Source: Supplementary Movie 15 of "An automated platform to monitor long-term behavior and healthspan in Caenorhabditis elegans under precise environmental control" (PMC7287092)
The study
The authors built an automated microfluidic system that houses single C. elegans in separate chambers with controlled temperature and a continuous flow of bacterial food, and records their behaviour repeatedly as they age, across genotypes, food levels and temperatures.

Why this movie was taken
It is one of three examples (Movies 13-15) of a daf-2(e1368) insulin/IGF-1 pathway mutant. One worm is in a circular chamber 1.5 mm in diameter, loaded at L4. It was kept at 20 °C and food OD600 10 until Day 1 adult, then from Day 2 at 25 °C and OD600 5 (E. coli HB101, with C22 to prevent progeny). Monochrome imaging under red LED light; no fluorescent marker. Single panel. Recordings were 10 s at 14 fps, twice an hour; this is a compilation of selected clips, shown at twice real speed, with the stage or day printed at the bottom. The time between clips is not stated. No scale bar; the chamber gives the scale.

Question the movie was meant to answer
How do this worm's posture and movement in the chamber compare across the ages shown?

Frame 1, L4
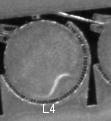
The animal is a single C. elegans larva at L4, the last stage before adulthood, swimming in liquid in which flowing bacteria are both food and surroundings. It moves by bending: excitatory and inhibitory motor neurons along the nerve cord contract body-wall muscle on one side while relaxing the other, and the bends travel along the body against an elastic cuticle. Posture therefore reads out the combined state of neurons, muscle and cuticle, as well as the worm's choice to move, feed or rest.

This worm carries daf-2(e1368), which weakens the insulin/IGF-1 receptor. From other work, reduced DAF-2 signalling frees the transcription factor DAF-16/FOXO to enter nuclei and promote stress resistance and long life. Some daf-2 alleles also make adults sluggish, so low activity need not mean decline. The movie follows whether this individual's bending holds up with age, though the shift to 25 °C and less food from Day 2 changes along with age.

Now the larva is slender and smoothly curved, with bends in opposite directions and part of its body near the chamber wall, leaving most of the arena open. That posture fits well-coordinated muscle along the body, but one frame cannot show whether it is swimming or pausing, and head and tail are not distinguishable.

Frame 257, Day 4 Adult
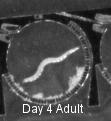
The worm swims vigorously as an L4 and again on Day 2, and by Day 4 it has grown to about twice its larval length. In the L4 clip its curvature changes side from one sampled view to the next while it travels nearly 0.9 mm from the slotted wall to the opposite side, so motor neurons are driving muscle on the two sides in quick alternation. On Day 1 it holds one tightly hooked, several-bend posture almost unchanged. Worms in liquid normally alternate swimming with quiet periods (PMC2834598), so this is probably a rest. On Day 2 the adult beats from side to side again, one end repeatedly reaching a clump by the slotted wall, possibly to feed. On Day 3 it is quiet, with a deep bend at one end that opens only slightly, and it starts Day 4 as a shallow S.

Length rises from about 0.6 mm to 1.2 mm and the body thickens, spanning most of the chamber. Adult growth in *C. elegans* comes mainly from enlarging cells and a stretching cuticle, plus an expanding germline, so weakened DAF-2 has not stopped it feeding and growing here.

Clumps, probably aggregated bacteria perhaps mixed with unhatched eggs, appear by Day 1 and later gather along the slotted wall. The dimmer surroundings from Day 2 fit the thinner food suspension.

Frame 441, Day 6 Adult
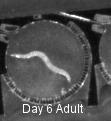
The adult spends these sampled moments moving little, and by Day 6 it is almost still, in sharp contrast to its Day 2 swimming. On Day 4 one end swings through a clear arc and curls over while the rest shifts only slightly. On Day 5 the S-shaped body changes modestly, and on Day 6 its bends stay nearly fixed in shape and place. Sustained swimming would have carried bends along the body.

The animal has neither straightened nor visibly shrunk, so its muscle tone and cuticle probably hold the curve during a quiet state. Its new orientation each day suggests that it moves between recordings, though flow could help turn it. Worms in liquid normally alternate swimming with quiescence (PMC2834598), and a full-grown body that nearly spans the chamber has less room to swim, so ordinary rest or confinement could explain this. Reduced insulin signalling is a weaker explanation, because in other work e1368, unlike e1370, did not slow adult movement (PMC5770877). Early neuromuscular decline or a feeding pause remain possible, and these brief clips cannot separate them.

The clumps along the slotted wall shrink by Day 5 and are mostly gone by Day 6, probably flushed out by the flow, perhaps partly eaten.

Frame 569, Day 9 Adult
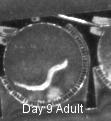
The adult stays quiet within the sampled clips but takes a new posture each day, so its muscles probably can still bend it. On Day 7 it is stretched almost straight with only shallow bends and barely shifts. On Day 8 it holds a deep bend with almost no change, and by Day 9 it lies in a different S. Long rests broken by occasional movement would explain this better than a body stiffly locked in one curve, although flow could also reposition it. The single Day 9 view cannot show whether it is moving.

The body keeps its length and shows no clear wasting; its brighter look on Day 9 mostly follows the lighting. On Day 8 a thin strand runs from the outer side of the deep bend to the slotted wall, perhaps bacterial slime or material from the vulva; it is not seen on Day 9. A hazy clump, probably aggregated bacteria, then lies near the mid-body, so the earlier clearing was temporary.

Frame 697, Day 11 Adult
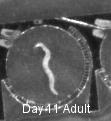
The adult keeps alternating long stillness with changes of posture between recordings. Its Day 9 S-shape holds almost unchanged, resolving what the single view could not. On Day 10 it rests in one wide bend along the slotted wall, with very little change, and by Day 11 it lies mid-chamber with several shallow alternating bends. Flow could turn or carry a limp body, but a new multi-bend pattern is more easily explained by muscle contracting on opposite sides, so motor circuits and muscle are probably still working.

One end on Day 10 tapers to a fine point and is probably the tail, putting the blunter head by the slots; whether it is feeding cannot be seen. Body length is roughly maintained, and the Day 9 clump has gone by Day 10. Ageing, satiety and ordinary rest all fit this pattern, and the clips do not separate them.

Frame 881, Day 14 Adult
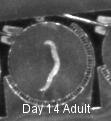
The worm can still bend actively, but the movement seen within clips is mainly at one end. On Day 11 a hooked end straightens and swings outward while the remaining bends stay almost in place. On Day 12 a tight hook holds and then opens, with the opposite arm nearly fixed. Flow alone would be unlikely to move one end so selectively, so muscle control there probably survives. That end may be the head, whose muscles have partly separate neural control. In other studies, ageing worms often lose whole-body travel before head movement, but exploratory bending during rest could look the same.

By Day 13 the body has a new posture, one end at the slotted wall amid hazy material, probably bacterial aggregate; feeding cannot be judged. The haze has largely cleared by Day 14, when the worm lies in a broad curve and measures about a tenth shorter than on Days 5–9. Ageing tissue, a shrinking germline or the lower food could cause that. Its texture is more uneven, perhaps from ageing tissue or adhering bacteria. The Day 11–12 movements weaken my earlier emphasis on near-complete stillness.

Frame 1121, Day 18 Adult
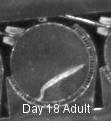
The worm still reshapes its body actively on Days 14 and 17, but at the start of Day 18 its bending looks restricted mainly to one end. Within Day 14 the half nearer the slots shifts from a broad curve to a shallow counter-bend while the opposite, hooked end holds, so slow bending is not confined to the tip. It lies tightly hooked along the slotted wall on Day 15 and holds an L-shape on Day 16, both almost unchanged. On Day 17 the end hooked against the slots lifts away from the wall and curls progressively tighter while the opposite arm stays nearly fixed, ending in a deep S. Steady flow toward the slots would not lift and coil one end, so muscle on the inner side of that hook is probably shortening.

On Day 18 most of the body is nearly straight, with a sharp bend near the end at the slots. That could be relaxed or weakening muscle, or flow drawing a limp body out. Day 7 was similarly straight and followed by recovery, so one view cannot show decline or death.

From Day 15 the animal stays in the half nearer the slotted wall, perhaps because weaker swimming lets flow carry it, or because it feeds there. Its body is now some 10–15% shorter than on Days 5–9; apparent body size also falls in other ageing worms as death approaches (PMC9524676).

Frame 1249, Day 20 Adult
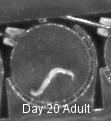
The worm is alive and still bends actively at Day 18, which weakens my earlier thought that its straight body might be limp. Within that clip one end stays at the slotted wall while the free end dips, swings back and curls into a hook, and the mid-body tilts and partly unbends. Flow might sway a passive body, but a new local curl at the tip is better explained by body-wall muscle shortening on one side. The bending is therefore not limited to the end at the slots, as I suggested.

On Day 19 the worm holds one broad bend almost unchanged, with both ends at the chamber wall. The faint band inside the bend is probably bacterial slime. By Day 20 it has left the wall and forms opposing bends with hooked ends, so muscle on both sides probably still works. Slow, local movement between rests fits late ageing with coordination partly preserved, although the lower food and warmth may contribute. The body remains roughly 15% shorter than on Days 5–9, so shrinkage has come before any clear loss of bending.

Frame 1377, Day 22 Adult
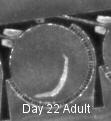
The worm still makes active but local bends through Day 21, mostly at one end while the rest of the body rests. On Day 20 the hooked end farther from the slots straightens and then partly curls again, while the main bends hold. That reversal is hard to explain by steady flow, so muscle on opposite sides there probably still takes turns contracting and relaxing. On Day 21 the mid-body lies against the slotted wall and one end uncurls and swings outward to the wall, while the opposite, tapering arm changes little. If that taper is the tail, the moving end is the head, which would fit head control outlasting whole-body swimming, but I cannot match ends between days.

By Day 22 the worm lies in one broad curve with a slight kink at its free tip. The new posture suggests it still repositions itself, perhaps helped by flow; this view alone cannot show movement. Its length is steady over these days at about 1.1 mm, still shorter than on Days 5–9.

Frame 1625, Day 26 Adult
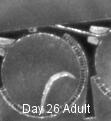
The worm's posture has become simpler: for several days it lies in shallow curves, and the only clear change within a clip is slow and partial. On Day 22 the arm farther from the slotted wall tilts outward as the mid-body partly unbends, while the tip keeps its slight kink. Muscle relaxing on the inner side of the curve could do this, but flow toward the slots could push a soft body the same way, so it is weaker evidence of active bending than the earlier curling.

By Day 23 the worm is nearly straight with a faint S, and on Day 24 it holds one low arch almost unchanged. Day 25 is a flatter arch. By Day 26 it has a much deeper bend, harder to explain by drift alone, so some body-wall muscle probably still shortens. In other studies ageing worms lose muscle and motor output gradually, which would fit fewer, gentler bends, though rest would look similar. Body length holds near 1.1 mm, with no further clear shortening since about Day 18.

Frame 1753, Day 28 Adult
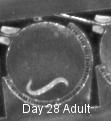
The old worm is still moving itself, and in the Day 27 clip both ends take part. The end at the slotted wall starts sharply bent, straightens, and then bends sharply again as the clip ends, while the free tip goes from angled outward to gently curved the opposite way. Between the two bends the body is almost straight. Flow might swing a soft body, but a bend that opens and re-forms, and reversed curvature at the tip, are better explained by muscle on the two sides trading contraction and relaxation. On Day 26 the deep bend only opens a little, which relaxation or flow could also cause.

By Day 28 the worm lies clear of the wall in an S with opposite hooks at its ends, so opposing muscle groups probably still shorten at 28 days. This weakens my suggestion that simpler postures marked steady loss; rest or day-to-day variation fits at least as well. Movement remains slow reshaping, without sustained travelling bends. Body length looks similar across these three days.

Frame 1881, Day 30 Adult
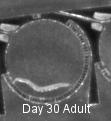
The worm is still bending actively at Days 28 and 29, now in mid-body as well as at the ends. On Day 28 one hook tightens while the other straightens into a fine taper at the slotted wall. The crest beside that taper shifts toward mid-body before flattening, perhaps part of a bend passing along the body, which slightly weakens my view of purely local reshaping. On Day 29 one arm curls into a tight, blunt hook, the tapering arm dips toward the wall, and the middle trough then opens. Muscle contracting on one side as the other relaxes explains this better than flow. If the tapers are the tail, the hooking ends are the head, consistent with strong late head control.

By Day 30 the worm lies in a shallow wave with one tip kinked, and one view cannot show whether it is resting or moving. Its length is roughly maintained. The body edge on the outer side of the bend looks uneven, perhaps a loosened cuticle or adhering bacteria, though image sharpness differs.

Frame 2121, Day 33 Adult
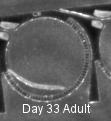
The worm can still bend its whole body in quick bursts at Days 31 and 32, the most vigorous movement of its late life so far. On Day 30 the kinked tip lengthens into a straighter limb as the crest beside it moves toward mid-body and the trough beyond flattens, perhaps a bend passing along the body. On Day 31 the worm lies almost straight and still for the first half of the clip, both ends at the chamber edge, then pulls free of the wall, forms a strong S and opens into a wide curve. Day 32 repeats the pattern: a motionless shallow curve, then bends that rearrange along the body in every sampled view, from a sharp-troughed S to several opposing bends. Steady flow would not fold a limp body into changing opposing bends, and the abrupt start looks like a switch from rest to locomotion, so motor neurons and muscle on both sides are probably still working. My earlier emphasis on local, end-dominated movement was too narrow. The sampling is too sparse to trace a travelling bend.

On Day 33 the worm holds one shallow curve almost unchanged, with one end at the chamber wall. Given the burst a day earlier, rest is as plausible as weakening. Body length changes little over these days, remaining near 1.1 mm.

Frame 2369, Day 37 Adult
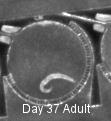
The very old worm is probably still able to shorten its body-wall muscle on Day 37, after several days in which it gave little evidence of active bending. On Days 34 and 35 it lies almost straight with both ends at or near the slotted wall. Within the Day 34 clip its slight bow toward the slots slowly straightens, the body moving about 50 µm away from the wall; that is against the expected push of the flow and may be weak muscle activity, though elastic recoil could also do it. The Day 35 clip shows virtually no change. Low muscle tone, rest, or flow holding a limp body against the slots would all look like this. On Day 36 its shallow, angular bends follow the wall closely enough that flow could be draping it there.

By Day 37 it is off the wall, one end curled into a tight hook and the other tapering to a point. Flow would not readily coil a limp body this tightly, so muscle on the inner side is probably contracting. The hook holds almost unchanged within the clip, apart from a slight shift at its tip, so this is posture more than movement.

The body looks slightly shorter than on Day 33, perhaps from contraction, late shrinkage, or the tip curling out of focus.

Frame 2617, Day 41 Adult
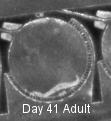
The worm probably still reshapes itself until Day 38, then shows no convincing sign of muscle activity through Day 41. On Day 38 it has swapped the Day 37 hook for a smooth S near the slotted wall, which supports working muscle on opposite sides. On Day 39 it lies bent at one angular kink and holds it almost unchanged. It is nearly straight on Day 40, and on Day 41 lies low against the slots with one thin upturned tip, again almost motionless. Sharp kinks in place of smooth curves could mean lost internal pressure or failing muscle, and flow could press such a body against the wall. Death is possible, but short still clips cannot prove it.

Clumps, probably bacterial aggregate, crowd the chamber on Day 40, some apparently stuck to the mid-body. Most have cleared by Day 41, but material remains beside the worm and its outline is ragged. Adhering bacteria or decaying tissue could explain this, and both obscure body length.

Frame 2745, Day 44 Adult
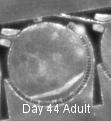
The worm shows no convincing muscle activity from Day 42 to Day 44. It lies nearly straight with one shallow bend bowed toward the slotted wall, and holds still through the Day 42 and Day 43 clips. Between days it shifts along the slots and back. Weak movement could do this, but so could flow carrying a limp body, and the repeated simple bend no longer requires opposing muscles to contract. Deep quiescence, failing neuromuscular function and death all remain possible.

The body outline is smooth again, with tapering ends, so the Day 41 raggedness was more likely adhering material than decaying tissue. An intact cuticle does not prove life, since it can outlast the animal. At about 1.1 mm by the chamber scale, the body is shorter than on Days 5–9 but close to its length on Days 30–35, so the shrinkage is not new.

Hazy patches keep their positions over these days, probably bacterial film on the chamber surface. The brightest lies where a dense clump rested on Day 40, so that aggregate may have seeded the film. Brighter clumps near the slots on Day 44 are probably fresh aggregate.

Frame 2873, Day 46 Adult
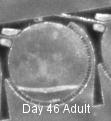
The worm still shows no muscle activity that can be told apart from passive drift. It holds its shape through the Day 44 and Day 45 clips. Between those days it swings along the slotted wall and flattens into a nearly straight line, with both ends resting at the wall. A weak contraction could do this, but flow toward the slots could also carry a limp body until its two ends catch. By Day 46 it lies in almost the same place and shape, the least day-to-day repositioning so far, which makes death or profound immobility more likely without proving either.

The mid-body now has a slight angle and a small bump on the side facing the slots. The bump could be a protruding vulva, which sits near mid-body and often bulges in old hermaphrodites, or adhering bacteria. The body remains about 1.1 mm long with a continuous outline, so no further shrinkage or breakdown is evident.

The bright clumps lasted through Day 45 and have largely gone by Day 46, fitting loose bacterial aggregate.

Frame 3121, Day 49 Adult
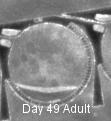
The worm is now most likely dead or deeply immobile. From Day 46 to Day 49 it stays in the same place along the slotted wall, in nearly the same shallow bow, and does not move within any of the four days' clips. Earlier in life, even long rests were broken by new postures within a day or so, so three days of near-constancy carries more weight than any single still clip. A wild-type worm in the same device also ends its record in this shallow bow along the slots, which suggests that it is where flow leaves a limp body. Feeble twitches or pharyngeal pumping could still be missed at this resolution and sampling.

By Day 49 the mid-body angle has softened into a smooth curve and one end sits slightly higher along the wall. Flow settling a limp body against the slots would explain this without muscle contraction.

The mid-body bump is clear on Day 47 but by Day 49 only a faint bright spot remains at about that site, no longer projecting. A protruding vulva turned out of profile as the body rolled, or a little adhering material, would both fit. The outline stays continuous at about 1.1 mm, showing no obvious breakdown, as expected while the cuticle holds.

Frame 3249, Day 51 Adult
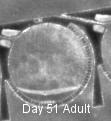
The worm again shows no sign of muscle activity and is still most likely dead or deeply immobile. It holds its shape through the Day 50 and Day 51 clips, and only between those days does it slide slightly along the slotted wall, one end dropping and the other rising, while the shallow bow sharpens into a slight mid-body angle. A limp body nudged by flow would do this, although a rare feeble contraction cannot be excluded.

By Day 51 a small bump is back at the mid-body, facing the slots. Its return at about the same site favours a structure on the body, such as a protruding vulva that turned out of view and back as the body rolled, though adhering or fresh debris could look the same. The body remains about 1.1 mm long and its outline unbroken, so the cuticle probably still holds. Haze near the chamber's far wall has brightened, perhaps as bacterial film builds up.

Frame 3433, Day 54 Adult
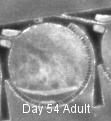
The worm again shows no muscle activity from Day 51 to Day 54, and death is now the most likely reading. It keeps its place along the slotted wall and holds its shape through the Day 54 clip, while the slight mid-body angle and bump soften into a smooth bow. A limp body settling in the flow would explain that without contraction. Its ends look fainter and perhaps slightly drawn in, at just over 1 mm, but haze hides the tips, so I would not call this shrinkage or decay.

Bacteria are probably taking over the chamber surface instead. Haze brightens across much of the arena, mostly by Day 53, and its patches and a dark gap then keep their positions, as an attached film would. An active worm would probably graze or disturb such a film, so its spread fits immobility, though film could also form above or below the worm's plane. The strip between body and slots stays clearer, perhaps because the worm shields it from drifting bacteria.

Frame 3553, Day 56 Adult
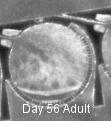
The worm still shows no muscle activity, so death remains the most likely reading. It holds the same shallow bow along the slotted wall through the Day 55 and Day 56 clips, about ten days after it last clearly changed position. Between Day 54 and Day 56, one end rises only slightly along the wall, which flow or settling could cause without contraction. That end now shows up more clearly, and the body measures about 1.1 mm again, so its faintness on Day 54 was probably masking by haze, not shrinkage. The outline remains continuous, suggesting the cuticle still holds, although internal tissue breakdown would not be visible here.

The bacterial haze keeps its pattern and grows somewhat denser beside the slots farther from the worm, where flow may collect cells. Its dark gap and the round clear spots near the body stay in place and become sharper, supporting an attached film that the worm no longer disturbs.

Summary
The worm bends when motor neurons contract body-wall muscle on one side and relax the other against an elastic cuticle, so its posture reports on nerve, muscle and the choice to move or rest. It swims vigorously as an L4 and on Day 2, with quiet clips on Days 1 and 3, and grows about twofold in length by Day 4, so feeding and growth continued despite weakened DAF-2. On Days 5–10 it is mostly still within clips but takes new postures between days. Active bends, often at one end, appear on Days 11–12, 14, 17–18 and 20–21. Its body has shortened by about a tenth by Day 14 and roughly 15% by Days 18–30. After simpler curves on Days 22–26, bending strengthens on Days 27–30 and becomes bursts of whole-body bending on Days 31–32. Days 33–36 show little, but a tight Day 37 hook and a Day 38 S suggest working muscle. From Day 39 no convincing muscle activity appears. From Day 45 to Day 56 the worm keeps almost one place and shape, and is most likely dead, while bacterial film probably spreads.

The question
The movie answers this partly. Posture compares clearly: fast-changing C and S shapes at L4 and Day 2, a large adult with varied S, hook and arch shapes through about Day 33, mixed shapes to Day 38, then a nearly straight or shallow bow along the slotted wall (Days 44 and 56). Movement compares less well. Travel through the chamber is seen only at L4; side-to-side beating continues on Day 2; later activity is slow, often local reshaping until the late bursts of Days 31–32. Many clips between are still, so decline is uneven until the final loss around Days 38–46. Selected short clips cannot give activity rates, worms in liquid normally rest between swims (PMC2834598), and flow can mimic weak movement. The wild-type worm of Movie 1 bends strongly in most clips on Days 5–10, when this worm is quiet, but makes its last clear bends around Days 17–18. Single worms cannot show the effect of daf-2, temperature or food.

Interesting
First, the worm moves more strongly on Days 27–32 than on Days 22–26, and on Days 31–32 it goes abruptly from stillness to whole-body bending. Motor capacity may outlast spontaneous activity, so quietness may partly be rest. I am sure of the bending, less of the cause. Score all the recordings, then test quiet worms with touch or light and image muscle calcium.

Second, it spends much of its time from Day 15 near the slotted wall, finally lying along it. Early on this could be feeding or weak swimming; later, passive drift is likely, because the wild-type worm of Movie 1 ends in almost the same bow. Reverse or pause the flow, compare dead worms, and track pharyngeal pumping; pumping and touch responses would also date death, probably between Days 39 and 46.

Third, haze builds from about Day 42 and thickens most on Days 52–53, with fixed patches, the brightest where a clump rested on Day 40, and fixed clear spots near the body. An active worm may limit bacterial film, but immobility alone is not enough: the wild-type worm lay still for its last days without such a mottled haze. Clumps that settle may seed the film. I am fairly sure it is attached, unsure why. Compare empty chambers, paralysed worms and active worms using fluorescent HB101.

